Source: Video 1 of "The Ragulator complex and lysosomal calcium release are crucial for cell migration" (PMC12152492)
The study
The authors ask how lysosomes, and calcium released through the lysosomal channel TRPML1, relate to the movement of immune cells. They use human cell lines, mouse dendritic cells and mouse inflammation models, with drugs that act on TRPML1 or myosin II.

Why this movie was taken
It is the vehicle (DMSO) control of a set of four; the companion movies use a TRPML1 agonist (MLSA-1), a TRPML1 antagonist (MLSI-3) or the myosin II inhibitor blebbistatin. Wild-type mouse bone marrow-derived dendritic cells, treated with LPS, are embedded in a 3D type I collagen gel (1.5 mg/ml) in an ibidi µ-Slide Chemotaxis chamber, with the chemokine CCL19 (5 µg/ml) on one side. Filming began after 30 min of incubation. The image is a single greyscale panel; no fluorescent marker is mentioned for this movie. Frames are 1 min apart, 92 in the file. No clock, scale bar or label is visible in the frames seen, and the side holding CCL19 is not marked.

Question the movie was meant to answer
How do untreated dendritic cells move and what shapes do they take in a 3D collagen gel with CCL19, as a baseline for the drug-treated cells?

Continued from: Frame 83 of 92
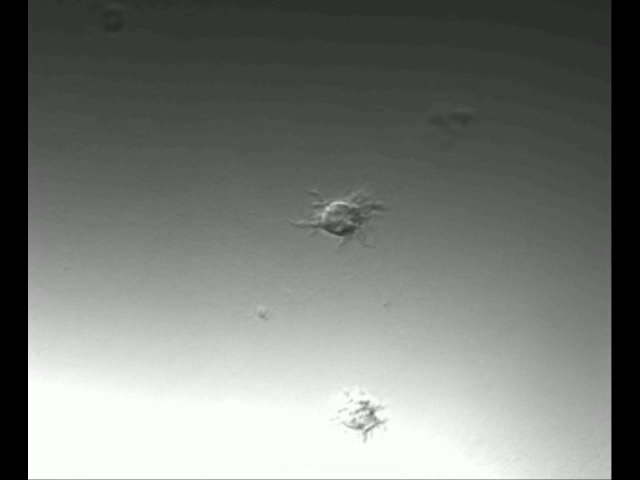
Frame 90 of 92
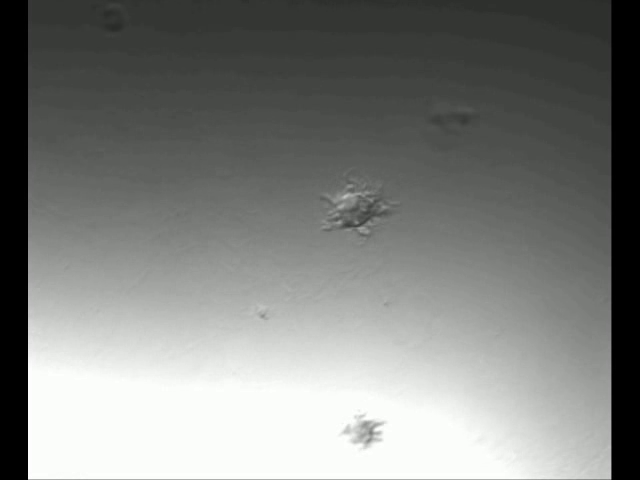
The polarised dendritic cell finishes bringing in its rear and loses its distinct tail, ending as a compact cell with ragged protrusions almost all around it. The tail tip barely moves in the first minute, then advances by about two-thirds of a body width over 7 min, roughly twice the body's gain. Late on, the tail thickens into looped folds before shortening to stubs, as if slack membrane buckles while being drawn in. That suits myosin II retraction of a freed rear, though actin-driven ruffling there could look similar; sharper gel texture nearby hints at a small focus change.

Spikes, a brief loop and a pointed front veil come and go, but none becomes a lasting leading edge. The cell still drifts the same way, so it has probably weakened its front-rear shape without reversing.

The bent cell shifts about a third of its width away from the polarised cell, while a thin spike on its opposite side retracts. Saturation hides part of its outline, so this is weak evidence of migration. The round cell stays put.

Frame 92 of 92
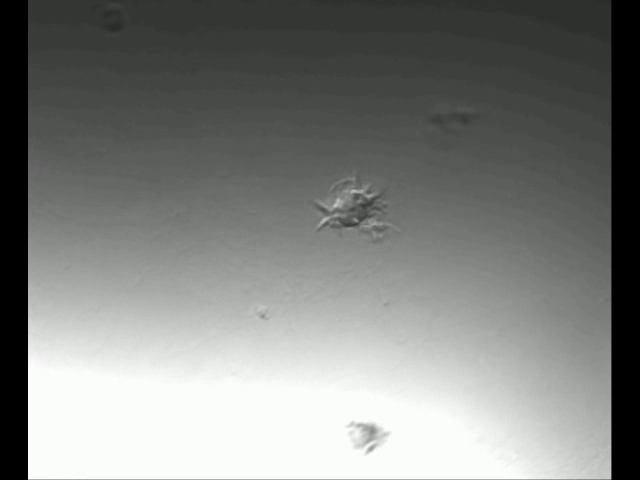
The formerly polarised dendritic cell stays in place while it rebuilds its protrusions on all sides, so its weakened front-rear shape has not recovered. Many fine spikes first give way to a thin, ribbed fan on the side facing the bent cell. A minute later that fan is a folded flap with a curved spike, while an arched veil edge rises opposite and thicker tapered branches extend backward from the former rear, where the tail had been. Actin is probably building sheets and bundles around the cortex without one site dominating, and even the old rear can now protrude.

The bent cell draws in most of its spikes, becoming compact and then wedge-shaped as it shifts by no more than about a sixth of its width farther from the other cell. A small speck left apart for a minute could be a spike tip whose shaft is lost to saturation. The round cell does not move.

The drug-free baseline here is therefore constant probing with intermittent travel and very unequal motility; with so few cells and CCL19 unmarked, it cannot show chemotaxis.

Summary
Dendritic cells in collagen probe pores with actin-rich protrusions, while the rear must be pulled along behind. In other work, myosin II does this, promoted by lysosomal calcium released through TRPML1 [PMC8487646]. Times count from the start of filming.

The polarised cell crawled with its veiled front leading, four to five body widths in 91 min. From 0 to 28 min it advanced while its tail lagged and was drawn into a thin tether. It slowed, and from about 36 to 66 min it gained only about half a width, though its protrusions formed and withdrew within minutes. At 45 min the far tail recoiled within a minute, leaving specks at the old tip, then refilled backward over about 10 min. From 60 min the tether kinked at a fixed point near the body. The body then sped up, and the tail tip followed at about 70 min. The rear was retrieved by 89 min, and the cell ended compact, with protrusions all around.

The bent cell stayed in place, spread a veil at about 60 min, then moved intermittently from about 65 min, at a steep angle (about 70°) to the polarised cell's path. The long curved cell left within about 13 min. The round cell reshaped but did not travel, and a smaller round cell at the field's edge never moved.

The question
The movie answers it partly. Drug-free cells take several shapes: pointed-tailed with a veiled front (frame 1), tethered with a protrusive crown (frames 29 and 49), spiky all around (bent cell, frame 72; formerly polarised cell, frame 92) and rounded. Movement is intermittent and unequal: the polarised cell nearly stalls through frames 37–66 and travels best before frame 37 and through frames 70–89, while the round cells never migrate.

It does not show attraction to CCL19. Its side is unmarked, few cells are seen, and the two cells followed longest go different ways. Myosin II and TRPML1 activity is not measured, and without a scale bar speeds are only relative. Defocus and saturation blur some shapes.

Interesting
1. The tail recoils once and recovers (frames 46–56), then is retrieved for good as the cell loses its front-rear shape (frames 72–92). The first recoil may have left a fibre attached, so lasting release may need the tip and the hinge near the body both to let go. A held rear might also help maintain polarity, or both changes might follow a shift in contractility. In the companion blebbistatin movie, cells keep long drawn-out tails, which fits a myosin II role in retrieval. The sequence is fairly clear, but the link is a guess from one cell. Cutting the tether with a laser, or imaging membrane, myosin II and calcium during release, could test it.

2. Protrusion is largely uncoupled from travel. Veils and spikes turn over within minutes while the body nearly stalls (frames 37–66), perhaps because rear attachment or pore size limits movement. I am confident of the stall, less of the cause. Varying collagen density, with F-actin and labelled fibres imaged in 3D, would help.

3. The bent cell starts moving late, after spreading a veil, without a lasting front (frames 60–72). This could be delayed activation, random probing or movement around obstacles. The move is clear; its trigger is unknown. Tracking many cells with CCR7 and maturation markers, with and without a CCL19 gradient, could separate these.

